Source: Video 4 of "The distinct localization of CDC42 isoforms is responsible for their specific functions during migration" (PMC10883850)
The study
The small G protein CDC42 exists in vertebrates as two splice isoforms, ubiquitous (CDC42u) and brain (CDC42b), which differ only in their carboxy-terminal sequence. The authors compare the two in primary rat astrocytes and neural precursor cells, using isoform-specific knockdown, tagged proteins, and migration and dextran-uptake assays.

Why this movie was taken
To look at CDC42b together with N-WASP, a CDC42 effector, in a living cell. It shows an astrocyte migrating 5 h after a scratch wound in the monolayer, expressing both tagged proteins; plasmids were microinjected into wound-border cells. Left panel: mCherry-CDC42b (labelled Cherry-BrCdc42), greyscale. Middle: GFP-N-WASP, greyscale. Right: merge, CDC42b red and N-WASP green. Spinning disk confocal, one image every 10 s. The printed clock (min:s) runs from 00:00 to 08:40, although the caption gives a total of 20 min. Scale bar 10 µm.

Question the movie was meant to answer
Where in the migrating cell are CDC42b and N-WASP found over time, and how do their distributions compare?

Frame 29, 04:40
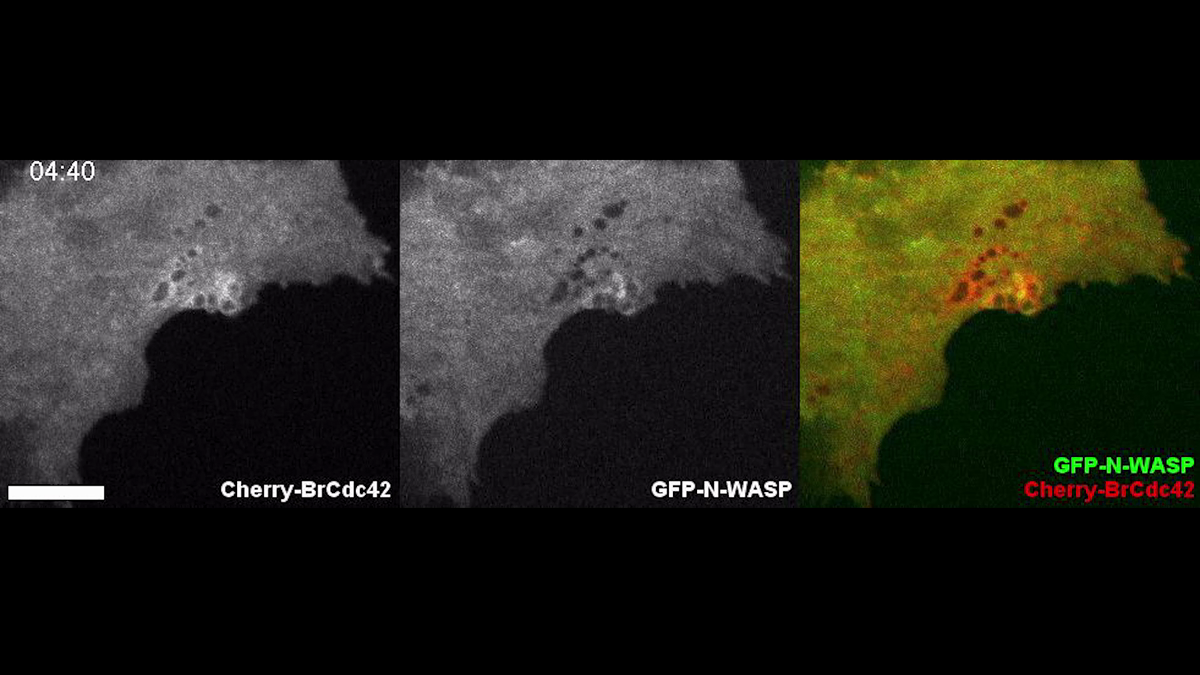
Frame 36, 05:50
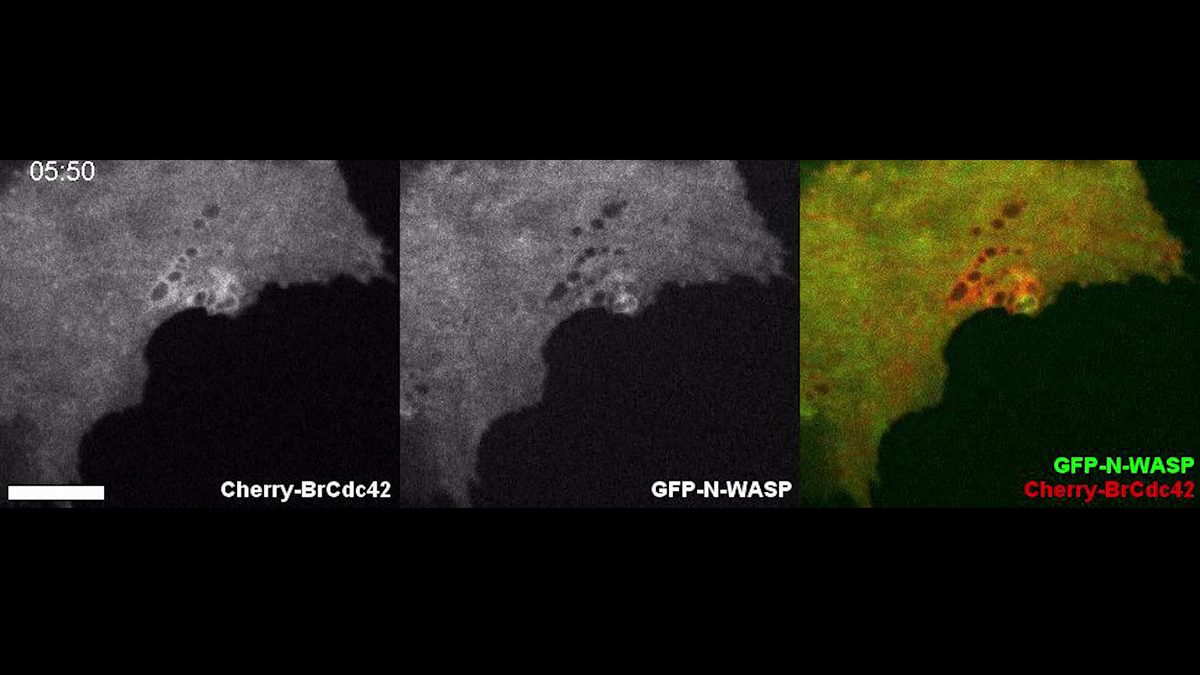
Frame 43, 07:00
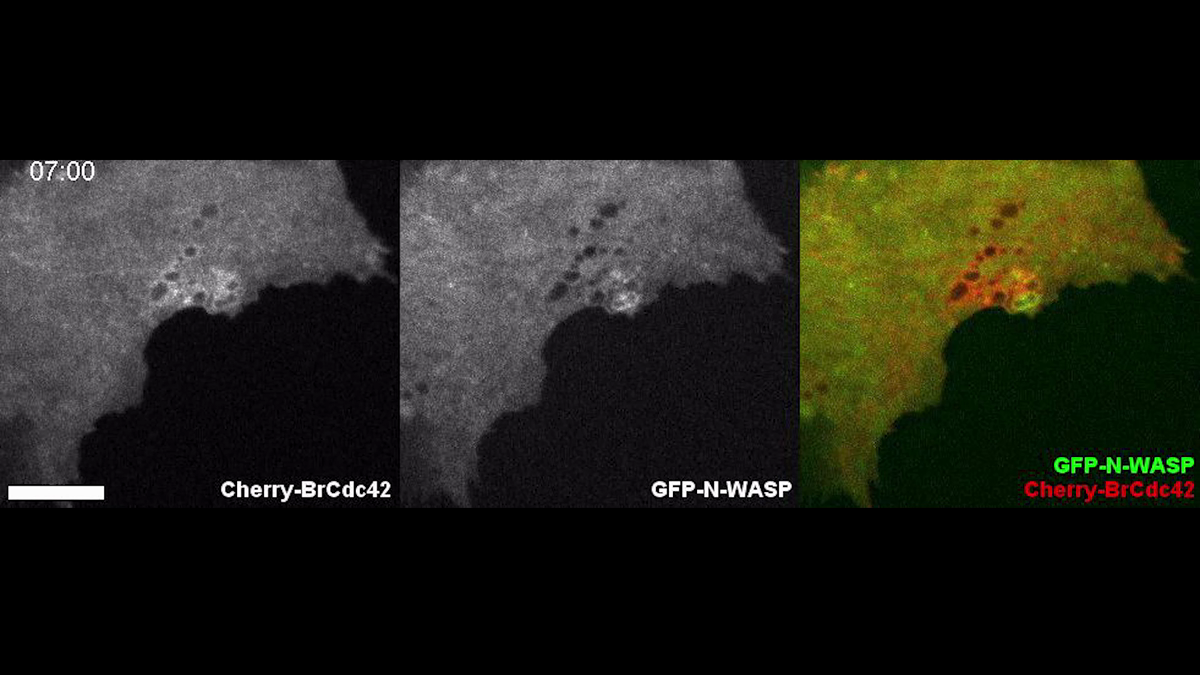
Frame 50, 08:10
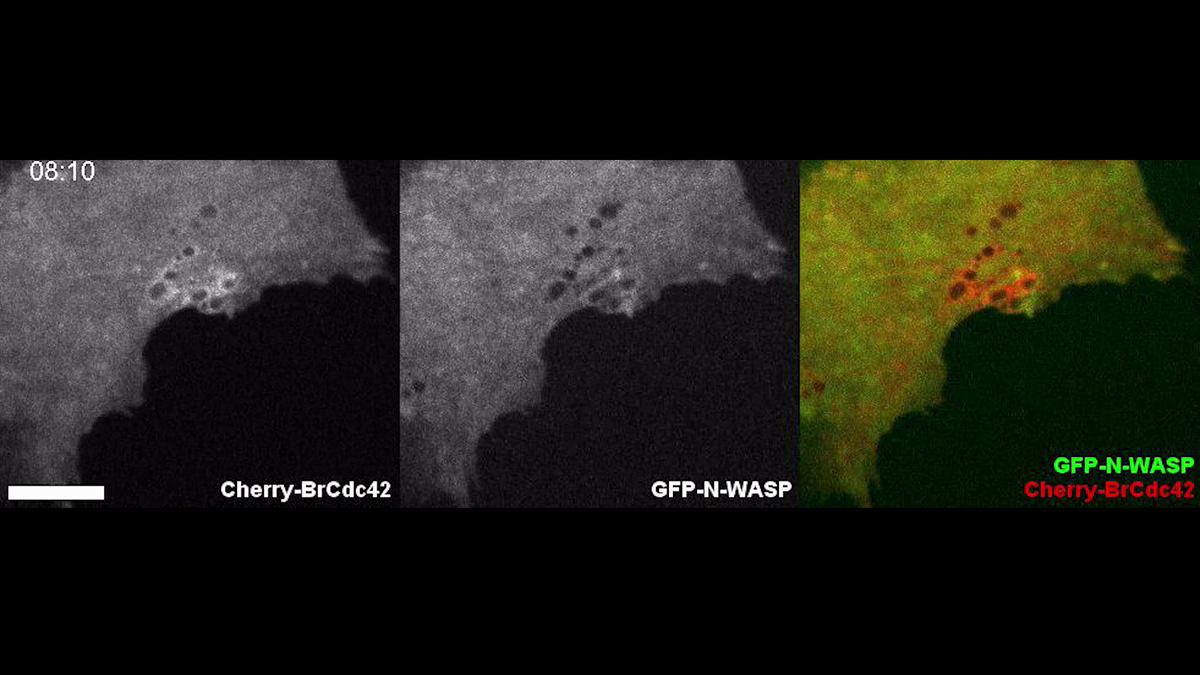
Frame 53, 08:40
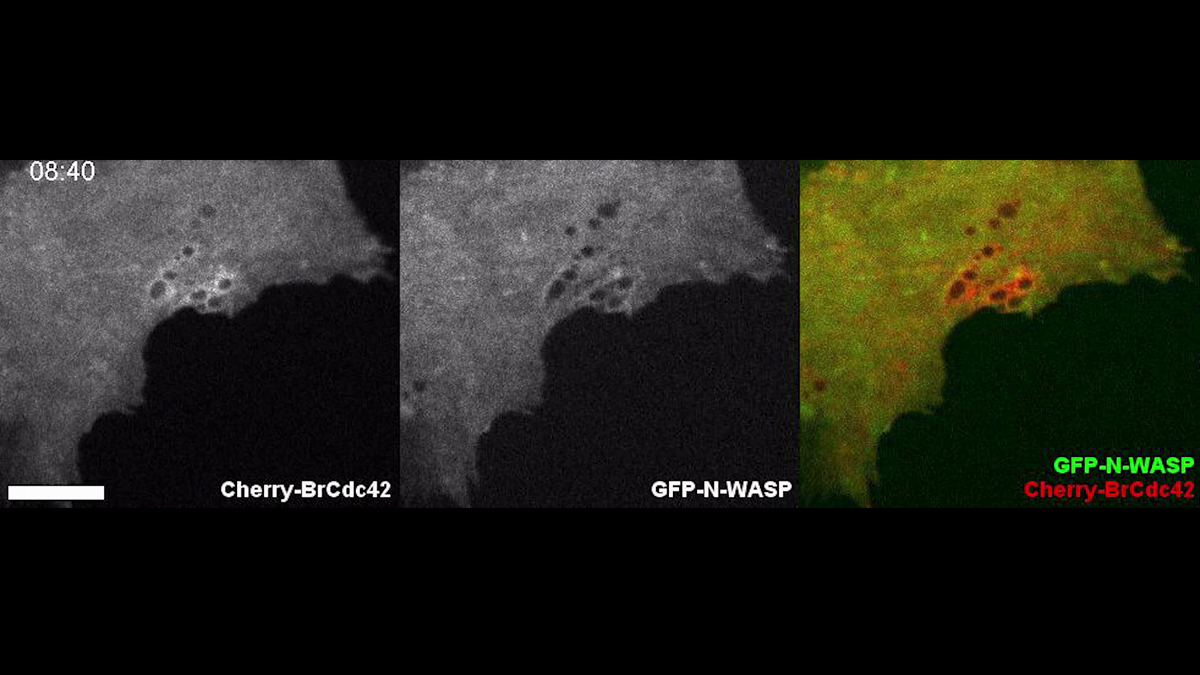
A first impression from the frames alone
One N-WASP-coated lobe vanishes while its uncoated sister lobe swells. Frames: the pinched compartment becomes asymmetric. The lobe away from the closing point loses its N-WASP rim by about 07:40, and its lumen grows to about 08:00. The other lobe keeps its N-WASP coat until its lumen is gone by 07:50. Known: branched actin built through WASp/Arp2/3 can compress a membrane compartment. Inference: if a neck stays open, the coated half could squeeze its fluid into the uncoated half, so the side that keeps N-WASP would set the direction of flow. This would be transfer of content by one-sided contraction rather than simple closure or scission. Emptying outside, pinching off or a focus change could look the same.

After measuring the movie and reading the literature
Coated vacuole lobe vanishes as bare lobe swells
Once in one crawling astrocyte, the half of a two-lobed vacuole that had lost its N-WASP coat doubled in visible area while the half still coated disappeared, but two uncoated vacuoles in the same cell also changed size in opposite directions, so the coat may not be what drives it.

What this movie cannot test comes first. It has no fluid tracer, no actin label and no depth, so neither flow nor contraction can be shown; what follows is one event in one cell.

At the wound-facing edge sits a cluster of fluid-filled vacuoles. From about 05:20 one is constricted into two lobes, and by 06:10 GFP-N-WASP outlines both. The first reader's description holds. The lower-left lobe loses its N-WASP rim by 07:40 (1.17 to 0.80 of cytosol), and its lumen, measured in the CDC42b channel, grows from 42 ± 4 to 104 ± 5 pixels. The other lobe is still coated (1.08 at 07:50) while its lumen contrast falls from 0.48 to 0.12. Swelling runs on to about 08:30. Cell-wide sharpness and a distant vacuole stay steady. Of 20 tracked lumens only two doubled within a minute; this was one.

The proposed mechanism, a coated half squeezing its fluid into the bare half, remains open and is weaker after testing. In its favour, coat loss comes about 20 seconds before expansion, and the wall between the lobes is lower than the wall to another neighbour. Against it, the second lumen that doubled lies beside a vacuole that later shrank to 0.4 of its area, in partly overlapping frames, and neither has a visible N-WASP coat. Opposite size changes therefore occur here without the coat. The survivor ends about 1.7 times larger in estimated volume than both lobes together, a walled-off vacuole deepens at the same time, and no neck is seen to open. Another coated vacuole shrank without its nearest bare neighbour growing. Emptying to the medium and a local change of plane also remain possible.

The source paper uses this movie for colocalisation only; Fig. 4F shows fixed cells, and the other figures, blots and reviews looked at do not describe the event. The kind of event is known: in RPE1 cells young macropinosomes squeeze out of their actin coat through gaps, leave it behind and round up, while ones that keep it collapse (PMC8590015). The most economical reading is a single example of that escape, seen through N-WASP in an astrocyte. What is left as new is the timing in this one compartment: local N-WASP loss precedes expansion of that lobe. Whether it decides which lobe survives is untested; dextran with an F-actin probe in fast 3D, with and without Arp2/3 inhibition, would decide it.

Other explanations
(a) Size change or exchange between touching vacuoles independent of N-WASP, including fusion, fission and osmotic change (about 25%). For: the uncoated pair in the same cluster, C's growth, B's excess growth. Against: B's coat loss precedes its swelling.
(b) A empties to the medium or re-fuses with the plasma membrane while B enlarges on its own (about 18%). For: A is at the free edge; an N-WASP-bearing spike lies beneath it. Against: timing match with B; spike intensity does not rise as A collapses (0.91-0.94 in f44-48, 0.85 at f49-50).
(c) Local tilt or rise of the edge brings B and C to their equators and takes A out of plane (about 14%). For: single plane, C deepens too. Against: cell-wide sharpness and vacuole G steady.
(d) Noise or mis-tracking (about 3%). Against: B's change is many times its scatter and both channels agree.
Passive coalescence is not separable from the best reading: summed area is 93 px before and about 104 after, and septum N-WASP falls from 1.32 (f44) to 0.92 (f47).

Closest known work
PMC8590015 (opened, passages; its figures not viewed): in RPE1 cells nascent macropinosomes wrapped in actin/filamin A are squeezed, pass through gaps in the coat, leave it behind and become round; in Phafin2-knockout cells they keep the coat, collapse and likely re-fuse with the plasma membrane. Its model already requires removal of actin nucleating factors and asymmetric force. It also reports that uncoated, mature macropinosomes readily fuse, which supports rival (a). Left as new: one example with N-WASP in an astrocyte, with lobe-by-lobe coat and lumen timing.
PMC4359923 (not opened, abstract opening): actin coats compress fused secretory vesicles; same principle, but to the outside and with myosin II.
PMC9203271 (not opened, abstract opening): macropinosomes shrink by ion and water loss, without a coat.

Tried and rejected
Fixed-threshold watershed deficits: rejected as a volume measure because B's basin takes in dim cytosol once A's wall goes and jumps fivefold; they do not support conservation. Automatic tracking of early coated vesicles and the early edge compartment slid into background; one was remeasured along a hand path by coat radius (5.5 to 3 px, f8-13). The search for a neck in the A-B ridge was inconclusive. The edge compartment that appears at f10-12 while that ring shrinks was considered as a second case, but no connection is visible. An N-WASP remnant moving from A into the edge spike was looked for and not found.

